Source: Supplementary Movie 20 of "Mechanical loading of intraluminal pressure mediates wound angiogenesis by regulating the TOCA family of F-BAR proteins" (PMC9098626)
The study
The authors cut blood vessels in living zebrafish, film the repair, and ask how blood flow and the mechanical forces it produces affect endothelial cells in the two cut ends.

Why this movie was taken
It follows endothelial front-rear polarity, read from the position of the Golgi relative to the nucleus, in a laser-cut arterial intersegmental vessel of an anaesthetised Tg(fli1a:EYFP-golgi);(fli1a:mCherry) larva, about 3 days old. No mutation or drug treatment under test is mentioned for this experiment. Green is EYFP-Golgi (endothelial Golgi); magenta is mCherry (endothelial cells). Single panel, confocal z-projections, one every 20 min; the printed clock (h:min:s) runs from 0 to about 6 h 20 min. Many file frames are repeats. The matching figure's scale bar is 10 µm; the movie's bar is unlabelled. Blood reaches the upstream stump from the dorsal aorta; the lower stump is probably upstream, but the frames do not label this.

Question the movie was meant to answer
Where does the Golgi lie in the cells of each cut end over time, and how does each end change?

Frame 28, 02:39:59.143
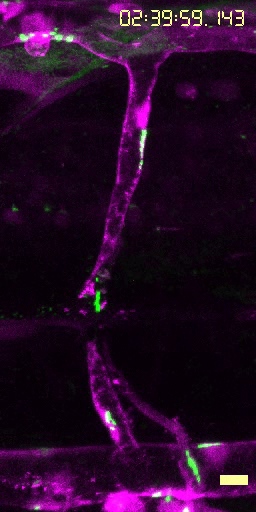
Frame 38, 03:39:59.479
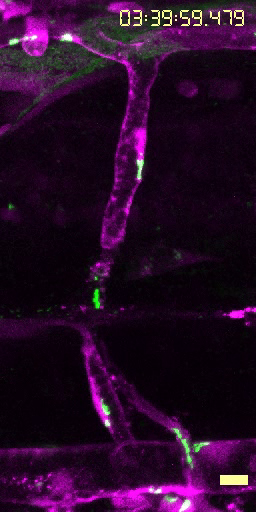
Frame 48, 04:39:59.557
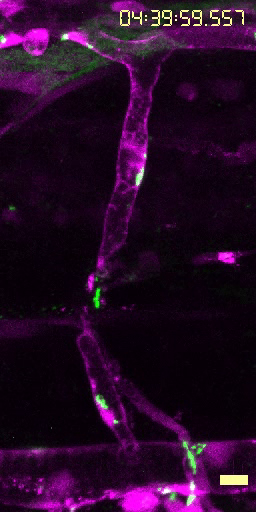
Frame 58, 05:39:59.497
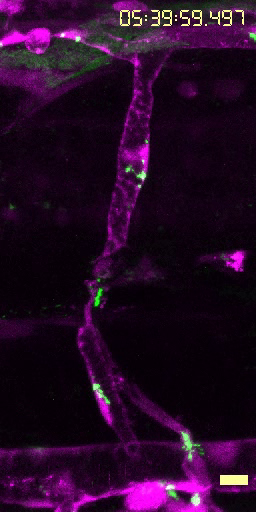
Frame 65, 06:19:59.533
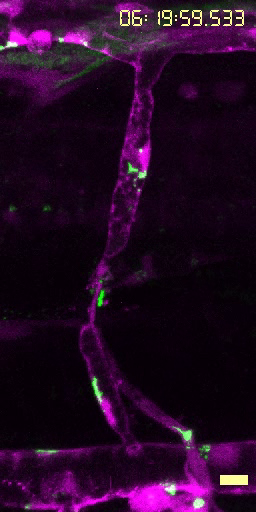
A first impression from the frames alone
The bridge closing the gap may come from the neighbouring oblique vessel rather than from the cut artery. Seen: by 2 h 40 min a fine mCherry process continuous with the oblique vessel runs along the ventral stump nearly to its tip. From about 4 h 40 min the stump's lumen ends in a smooth rounded cap, while a thin process above it lengthens into the debris. By the end the far outline of the oblique vessel appears to run past the cap and into this process. The cap keeps its shape while the process grows, as expected if they belong to different cells. Known: lymphatic cells migrate along arterial intersegmental vessels at these stages. Inference: a venous or lymphatic cell may have used the stump as a track and bridged the artery, so the join would not be artery-to-artery repair. A tip cell of the stump growing from one side of the cap remains possible.

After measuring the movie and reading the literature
Bridge across cut artery probably from artery itself
A neighbouring vessel does creep along the cut artery in this one film, but the thin strand that closes the gap first appears as a continuation of the artery's own tip, so the idea that a foreign vessel bridged the artery is not supported, though it is not excluded.

This concerns one event in one larva. The tests that would name the cell (single z-planes, single-cell labels, lineage reporters) cannot be run on these projections.

When an intersegmental artery is cut, repair is expected from its two ends. The first reader asked whether the thin strand closing this gap was lent by a neighbouring oblique vessel.

The neighbour is real. It already touched the artery before the cut (Fig. 5a), as expected of a sprout from the cardinal vein; such sprouts commonly contact future arterial segments and detach, and lymphatic cells use arteries as tracks. Its venous or lymphatic nature is inferred. After the cut it sends a fine process up the upstream stump, resolved from 140 min and level with the tip by 180 min.

The strand seems to start elsewhere. At 220 min two tips are still resolved. The new process continues from the stump's own bright, tapered apex, and the oblique tip is a dimmer ridge across a valley. The weakest point on the route from the new process is 80 toward the stump, 44 toward a faint horizontal structure and 27 toward the oblique process; the same test assigns the oblique tip correctly at 3 of 3 earlier time points. A first version of the test failed that control. The cap, taken as evidence of two cells, forms afterwards, at about 240-280 min, and then advances.

Golgi timing agrees, as correlation only. The oblique Golgi advances while its fine process extends and then stalls at about 200 min; the stump Golgi moves toward the gap from about 220 min as the strand grows.

One measurement goes the other way. At 380 min the strand is better connected to the right side of the cap (65-71) than to the left stump wall (58), and there stump wall and oblique flank overlap. A later contribution by the neighbour is therefore possible.

Of five other movies, none shows a bridge clearly made by a neighbour. In Movie 27 a process from the myoseptum runs beside the cut artery across the gap, yet the artery rejoins as a separate Toca1-positive tube. Movie 22 closes with no neighbour seen at the stump tip. The strand in Movie 5 is of uncertain origin.

The paper shows the oblique vessel and strand unlabelled; Supplementary Fig. 12 marks no neighbour.

My reading is ordinary repair by the stump's cell, about 70%, with a known kind of sprout alongside. The oblique vessel making the bridge is about 12%, and a mixed bridge about 8%. Optical sections at 200-260 min would settle it. The use is a caution: a neighbouring sprout can lie within a stump's outline.

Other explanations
1. Oblique cell makes the bridge (the first reader's reading): about 12%. For: its fine process reaches the apex by 180 min, 40 min before the bridge starts; at 380 min the bridge joins the right side, where this flank lies. Against: across a valley from the bridge at onset (27 v 80), dimmer, Golgi stationary while the bridge grows.
2. A cell of the faint horizontal structure at the myoseptum contributes: about 10%. For: a faint line from the left meets the stump apex at 200-220 min, when the apex bends toward it; it is the second-best connected source (44); a horizontal cell sends a process in Movie 27. Against: weaker than the stump, and the line was there earlier with little change.
3. Mixed bridge, stump process with the oblique process lying on it later: about 8%. For: the shift to the right side by 380 min and a weak right-hand shoulder at 300 min. Against: no second strand can be separated.
4. Drift, saturation or splicing artefact: not the cause of the structures.

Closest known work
PMC6737902 (opened in passages), nearest: secondary sprouts from the cardinal vein connect transiently, with lumen, to at least 77.5% of future arterial ISVs (40 aISVs, 43 embryos), then detach toward lymphatic fate. Same: a venous/lymphatic sprout against an arterial ISV. Differs: uninjured embryos, no bridging.
PMC9042226 (opened in passages): lymphatic cells migrate along arterial ISVs, helped by mural cells. Same: artery as track. Differs: no cut artery in the passages read.
PMC4275597 (opened in passages): vein-derived tip cells build arteries in the regenerating adult fin. Same: non-arterial cells making artery. Differs: plexus regeneration, cells tracked.
PMC9098626 (source, opened): the same larva, closure treated as repair.
Searches for lymphatic cells bridging a severed ISV returned no such report. What would be left as new is only a sprout lengthening along a cut arterial stump, 1 film, a small extension of the above.

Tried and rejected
Whole-image path test: failed its control, so replaced by the local test of a check, which passed 3 of 3 control time points. Local test after 240 min: no claim, because the oblique flank is no longer a separate ridge; at 380 min it points to the right side. Brightness as a cell label: suggestive only. Second strand beside the bridge: weak shoulder at 300 min only. Golgi inside the bridge or stump apex: no consistent signal (0-10 px), no identity from it. Macrophage origin: bright granular mCherry bodies visit the debris, but the strand grows up from the stump; not tested.

